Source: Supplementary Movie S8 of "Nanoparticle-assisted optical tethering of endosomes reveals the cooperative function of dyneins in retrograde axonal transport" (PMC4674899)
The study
The authors grow dorsal root ganglion (DRG) neurons in microfluidic chambers, load fluorescent nanoparticles into endosomes at the axon terminals, and film retrograde transport (towards the cell bodies) in axon segments hundreds of microns from both ends. They vary the nanoparticle type and the laser power.

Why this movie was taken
It tests particles without iron oxide. Live axons carry endosomes containing ~30 nm PFBT polymer nanoparticles coated with wheat germ agglutinin (WGA). PFBT fluoresces at 500–700 nm and is a known source of singlet oxygen when illuminated. Bright spots are nanoparticle-containing endosomes; the axons themselves are not labelled. Single greyscale panel, oblique illumination; the paper gives 488 nm at 15 W/cm² and 10 frames per second for this experiment, presumably also for this movie. There is no printed clock. The scale bar length and the direction of the cell bodies in the frame are not stated. Red arrows in some frames were added by the authors.

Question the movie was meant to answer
How do endosomes carrying these polymer nanoparticles behave in axons under laser illumination?

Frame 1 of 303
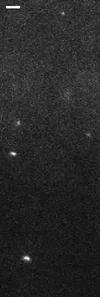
These sensory axons are carrying endosomes that formed at their terminals, where WGA binds sialic acid and N-acetylglucosamine sugars on membrane glycoproteins and is internalised along with its PFBT particle. In axons generally, microtubules point their plus ends toward the terminal, so dynein hauls such endosomes toward the cell body, typically at around a micron per second with pauses, while bound kinesins can oppose it. The light that makes PFBT visible can also make it generate singlet oxygen, which reacts within a fraction of a micron, close enough to reach the endosome membrane, its motors and perhaps the microtubule beneath. The experiment therefore asks whether illuminated cargo keeps travelling, stalls or changes in some other way, without iron oxide to absorb light and heat.

In this image the endosomes are sparse and discrete: two are bright, a few are fainter, and one hazy patch is probably out of focus. The brighter ones probably hold more particles, though uneven illumination or focus could contribute. The brightest is elongated and slightly bent, which could mean clustered particles, two adjacent endosomes or movement during the exposure. The cargo has already reached the mid-axon, so it was transported earlier; one frame cannot show which endosomes are moving now.

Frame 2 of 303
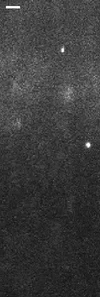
The continuous record of transport probably begins here, with a different set of endosomes from the image before. Transport cannot have exchanged them in one recorded interval: both bright endosomes are gone, and two others shine where there was none or only a dimmer one nearby. At 10 frames per second, an endosome moving a few microns per second covers well under a micron between frames. Two faint patches keep their places, so this is the same field, and they are probably stationary or out-of-focus material. The diffuse background is also much brighter now. Because such a background normally bleaches under the laser, the first image most likely comes from later in the recording, and the difference says nothing about cargo turnover.

The two bright endosomes roughly line up lengthwise with dimmer ones in that image, perhaps because they share axons, but identity cannot be established. The upper one is slightly stretched lengthwise, perhaps by motion during exposure. No speed, direction or light effect can be read yet.

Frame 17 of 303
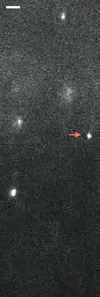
Motors are carrying three endosomes along separate paths in the same direction, probably toward the cell bodies since the cargo was loaded at the terminals, so dynein is the likely driver. The upper endosome covers nearly two and a half scale bars, slowing steadily to roughly a third of its opening speed without stopping. The right-hand one advances about two-thirds of a bar, stops about a third of the way through the interval and then barely creeps; the authors' arrow now marks it. A third appears at lower left within the field, brightening as it advances, probably by rising into focus, and is still travelling at the end, somewhat more slowly.

The slowing of one cargo and the arrest of another could be ordinary, from bound kinesins, crowding or lost motor–microtubule contact. Singlet oxygen damage is possible, but such a short stop cannot show it.

The lower of the two hazy patches stays in place but gains a compact bright core, which supports an endosome coming into focus, or another arriving there.

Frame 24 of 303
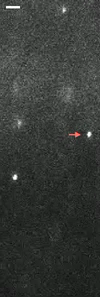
Dynein-driven transport, if these motors are indeed dynein, continues on two of the three endosomes at the reduced speeds they had already reached, while the arrowed one remains arrested. The lower-left endosome keeps moving throughout and covers about one scale bar at a fairly even pace. The upper one crawls forward a little under half a bar, at less than half its neighbour's speed. Both keep their earlier heading. The upper endosome has therefore slowed without halting, perhaps because fewer motors are engaged, kinesins oppose them or the axon resists more here.

The arrowed endosome only creeps about a tenth of a bar the same way, while the hazy patches hold their places, so field drift is unlikely to explain it. It is probably still tethered or held in a near-balance of motors. Because its neighbours move under the same illumination, light does not simply stop all cargo, though uneven particle load could make the singlet oxygen dose differ.

The upper endosome and both hazy patches dim, through bleaching or a focus change; this is not evidence of cargo loss.

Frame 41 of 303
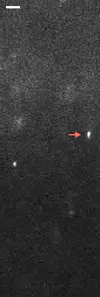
The arrowed endosome is not simply parked: it is pulled back about 0.4 scale bar against its earlier heading, turns around, and returns almost to its starting point, slowing as it arrives. Its neighbours do not share this excursion, so it is not drift. If the usual heading is dynein-driven, bound kinesins probably won briefly before dynein regained control. An elastic tether or axonal obstruction could also explain why it stops at the same place, so my "tethered" idea survives only if the tether has slack.

The lower-left endosome advances nearly a full bar, mostly early, then stalls, slips back slightly and recovers. The upper endosome keeps moving steadily until it is leaving the field. Some cargo therefore still runs under the same light; reversals like this occur in ordinary axonal transport, so they do not establish singlet oxygen damage.

The late dimming of the lower-left endosome coincides with a darker background, so it does not show particle loss. A faint spot appears at lower right, perhaps another endosome.

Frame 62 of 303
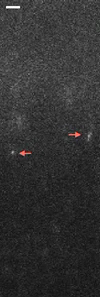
Long-range transport still works in this stretch of axon, while two endosomes now seem confined to short stretches of their tracks. The faint spot noted at lower right is indeed an endosome: it travels about two bars along a straight path in the usual heading, probably driven by dynein, before it is lost from view. It flickers out between sightings, probably by moving in and out of focus, so its continuous identity is inferred.

The authors' right-arrowed endosome again slides back nearly half a bar, turns and returns most of the way, taking several frames in each direction. This repeat, similar in size to the first, favours a slack tether or recurring dynein–kinesin tug-of-war over a single chance reversal. The left endosome creeps, then advances to nearly a bar in total and stalls where a second arrow appears. It then snaps back about 0.3 bar within a single frame and regains most of this within a few frames. So sudden a slip looks more like loaded motors losing the microtubule and re-engaging than like kinesins walking it backward.

Stalling despite running neighbours suggests a local cause, possibly including singlet oxygen damage. Both arrowed endosomes end dimmer, which bleaching or focus could explain.

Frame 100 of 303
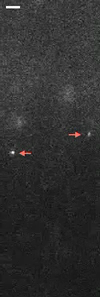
Both arrowed endosomes are now held almost in place, without net progress along their axons. The right one finishes its return in the first third of the interval, moving about 0.2 bar in the usual heading, then stays close to that place. It does not repeat its half-bar slide, so the recurring tug-of-war seems to have quietened, or whatever tethers it now allows less slack. The left one snaps back three times, by 0.2–0.3 bar within one or two frames, and each time regains most or all of the loss over the next several frames. This saw-tooth suggests motors that still pull it up to a limit, lose their grip under load and climb back, rather than dead motors or simple jostling.

The left endosome brightens strongly in the second half, and the right one fades and partly recovers. Focus changes therefore explain the earlier dimming better than bleaching or particle loss.

No clear long run occurs now, so nearby transport cannot be compared. The prolonged stall fits light-induced damage to motors or track, but also an ordinary obstruction that working motors cannot pass.

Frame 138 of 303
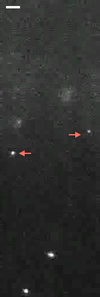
Dynein, probably, is again hauling cargo through this stretch of axon, so the microtubule transport system still works while the arrowed endosomes remain held. A new endosome appears faintly in the lower middle about two-thirds through the interval, then advances nearly two bars in the usual heading at a steady pace. It brightens greatly, probably by rising into focus.

Another bright endosome enters at the lower edge early on, creeps forward about 0.2 bar, and then barely shifts. Stalling is therefore not confined to the two arrowed sites, although this may be an ordinary pause.

The left arrowed endosome stays put. The right one wobbles, then late on creeps about 0.2 bar in the usual heading, so its motors or tether still allow some movement.

Bright cargo both runs and stalls under the same light, so particle load, as judged by brightness, does not by itself predict arrest. Cumulative singlet oxygen exposure could still matter, because the runner appeared recently and the arrowed pair have been illuminated longer.

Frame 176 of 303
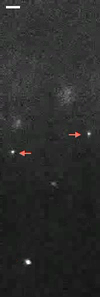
Probably dynein-driven, long-range transport now runs on two separate paths, while the arrowed endosomes remain held. The mid-field endosome covers about five scale bars in the usual heading, quickly through the first half and then at roughly half that speed. It nearly halts for about half a second in the last third of the interval, then moves on. Fewer engaged motors, opposing kinesins or greater local drag could each explain the slowing, and its recovery shows that a brief halt need not be permanent.

The lower endosome stays parked for about half the interval, then restarts and advances about two bars, with a short pause at nearly the same time as the runner's. Its first arrest was therefore a reversible pause, so it no longer supports a third site of lasting stalling.

The left arrowed endosome only jitters, and the right one slips back slightly, undoing most of its recent creep. Their hold thus looks local to each cargo or its track. Longer illumination could still explain it through singlet oxygen damage, but so could a pre-existing obstruction.

The mid-field runner repeatedly fades and recovers, and once blurs, which suggests changing depth rather than particle loss.

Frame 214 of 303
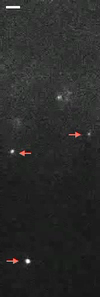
Retrograde transport, if the usual heading is toward the cell bodies, carries the mid-field runner past both stalled neighbours, while a third endosome joins the held pair. The runner fades almost to nothing, but a very dim trace continues along its path to the spot that brightens near the upper hazy patch. It is therefore almost certainly the same endosome, out of focus for a while. It covers about six scale bars in this interval without an evident long halt, probably driven by dynein.

The lower endosome, which had just restarted and run about two bars, makes no net progress, and the authors mark it. My earlier view that it was not a site of lasting stalling now looks premature. It is not inert, because about two-thirds through it slips back roughly 0.3 bar over a few frames, then takes about twice as long to return to its starting level. The left endosome makes a smaller, sudden early slip and slower recovery, and the right one creeps forward before dropping back about 0.2 bar. These excursions are not synchronous, so drift cannot explain them. Loaded motors probably still grip, let go and re-engage on each cargo, although kinesins or slack tethers could contribute.

Stalling after a run fits accumulating singlet oxygen damage, but also a local obstruction.

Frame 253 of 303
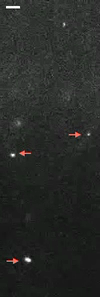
Retrograde transport, presumably by dynein, still works over long distances beside the three held endosomes. The mid-field runner, now past the upper hazy patch, advances about five more scale bars in the usual heading, roughly twice as fast in the first half as in the second. It dims out once, probably by leaving focus. It has been illuminated in view almost as long as the lower arrowed cargo, so exposure time alone does not explain arrest. Singlet oxygen dose could still differ with particle load, or the hold may be local to the track.

Two much fainter, blurred endosomes also travel the same way from about the middle of the interval. One advances about three bars toward the right-hand held endosome; the other moves more than a bar ahead of the lower held one, pausing on the way. New cargo is thus still being delivered outside the focal plane.

The lower endosome snaps back about a third of a bar within two or three frames, recovers over roughly ten, then repeats this. Its repeated return to nearly the same limit suggests working motors that stall against a tether or obstruction, lose their grip and climb back. It ends elongated, perhaps through motion or clustered particles. The left endosome slips several times and ends about 0.2 bar back, while the right one stays put.

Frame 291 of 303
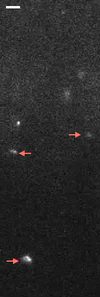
A dim endosome outside the focal plane runs and then halts, the three arrowed endosomes remain held, and the leading runner slows sharply. The blurred endosome, which had been approaching the right-hand held one, passes beside it and advances about four scale bars in the first half of the interval, brightening as it goes. It then stops abruptly and stays within about 0.2 bar. Cargo that reached this view only a few seconds ago can therefore halt too. The other faint newcomer advances about three bars before it is lost from view.

The leading runner, which covered about five bars in the previous interval, now creeps about a third of a bar by mid-interval, then picks up slightly to total just under one, probably because dynein was opposed or partly disengaged.

The lower endosome again snaps back about 0.3 bar and returns to its usual limit. The left one recovers its last backward drift, and the right one stays put.

Late on, the arrowed endosomes blur while the lower hazy patch sharpens to a point, so focus shifted. The lower endosome's spread-out look, which partly reverses, is therefore probably not photo-oxidative rupture. The patch is probably a stationary endosome present since early on, so not all stationary cargo needs prolonged illumination to explain it.

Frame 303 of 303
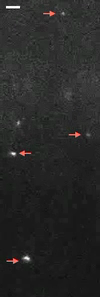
The leading endosome, the last clear runner in this stretch of axon, has now stopped near the upper edge, and the authors mark it as a fourth halted cargo. It slips back slightly, briefly reaches about 0.3 bar behind its furthest point, then recovers most of that. This resembles the smaller excursions of the other held endosomes, so motors probably still pull on it against kinesins or a tether. The left endosome slips back about 0.1 bar, while the lower and right ones make no net progress.

The left and lower endosomes become compact again as the stationary point above the left one dims and spreads, supporting a focus change over rupture. The blurred body fades without moving.

Because the runner also stopped eventually, it no longer argues strongly against cumulative exposure, as I suggested earlier. Runs ending in arrest fit singlet oxygen damage to motors or track, but this last halt is brief, and the movie has no low-light comparison to exclude ordinary pausing.

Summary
DRG axon terminals internalise WGA–PFBT particles into endosomes, which motors, presumably dynein, haul along microtubules toward the cell bodies. Frame 1 matches frames 302–303, so it is a late image placed first; the recording runs from frame 2. Times assume 10 frames per second and are approximate, because about one frame in ten repeats its predecessor.

From frame 2 to 24 (0–2 s), three endosomes share one heading; the right one stalls by about frame 10, while the upper one slows without stopping. From 24 to 62 (2–6 s), the right one twice slips back and returns, the left one stalls, and others run out of view. By frame 100 (10 s) both are held. From 138 to 176 (14–17.5 s), two newcomers run; the lower then halts and is marked from frame 177. The other can be followed, dimly in places, from about 126 to 303: it covers some 19 scale bars, slows from about 234 and halts near 283–291. A blurred endosome runs about eight bars (235–274), then also stops, unmarked.

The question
Under illumination, endosomes carrying PFBT particles run in one direction, then slow or halt one by one, without visible rupture or lasting resumption once marked. Frames 24, 100, 214 and 303 show one, two, three and four arrowed cargos. Runs past held neighbours (138–274) show that transport does not fail everywhere at once, so the cause acts locally or at different times. The time from first sighting to arrest varies from about a second to more than fifteen, so time in view alone does not predict it.

The movie answers how they behave, but only partly what light does. Oxidative damage to motors or track fits: PFBT particles make superoxide as well as singlet oxygen [PMC11284749], and peroxide oxidation slows another motor, KIF1A, or leaves it bound without moving, in vitro [PMC13196361]. With no low-light or particle-free comparison, an inferred heading and a very brief last halt, ordinary pausing or obstruction remains possible; axonal cargo pauses often, for example at microtubule ends [PMC7873188].

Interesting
1. Held endosomes often slip back 0.2–0.4 scale bar within one to four frames, then take several times longer to regain nearly the same limit (left, 57–100 and 180; lower, 197–263). The paper's Movie S5 shows larger jumps with the same fast slip and slow return. Working motors that stall, lose the microtubule and re-engage fit this better than dead motors; the right endosome's slower early excursions (25–68) fit tug-of-war equally well. I am confident of the motion, not the cause. Test with faster tracking, optical-trap force measurements and dynein or kinesin inhibition.

2. The first upper endosome and the last runner share a lateral position, and both slow near the upper edge: the first to about a third of its opening speed, the second to a halt. One axon may be harder to traverse there, perhaps through crowding or a microtubule gap, whatever the light does. Confidence is low, with two cargos and a presumed shared path. Label microtubules and mitochondria, and map the speeds of many cargos.

3. The blurred endosome halts within about 4 s of first sighting, sooner than the brighter runner. Confidence is good for the halt, but low for any link to light, because its load and earlier exposure are unknown. Compare speed histories across laser powers, with and without singlet oxygen quenchers.

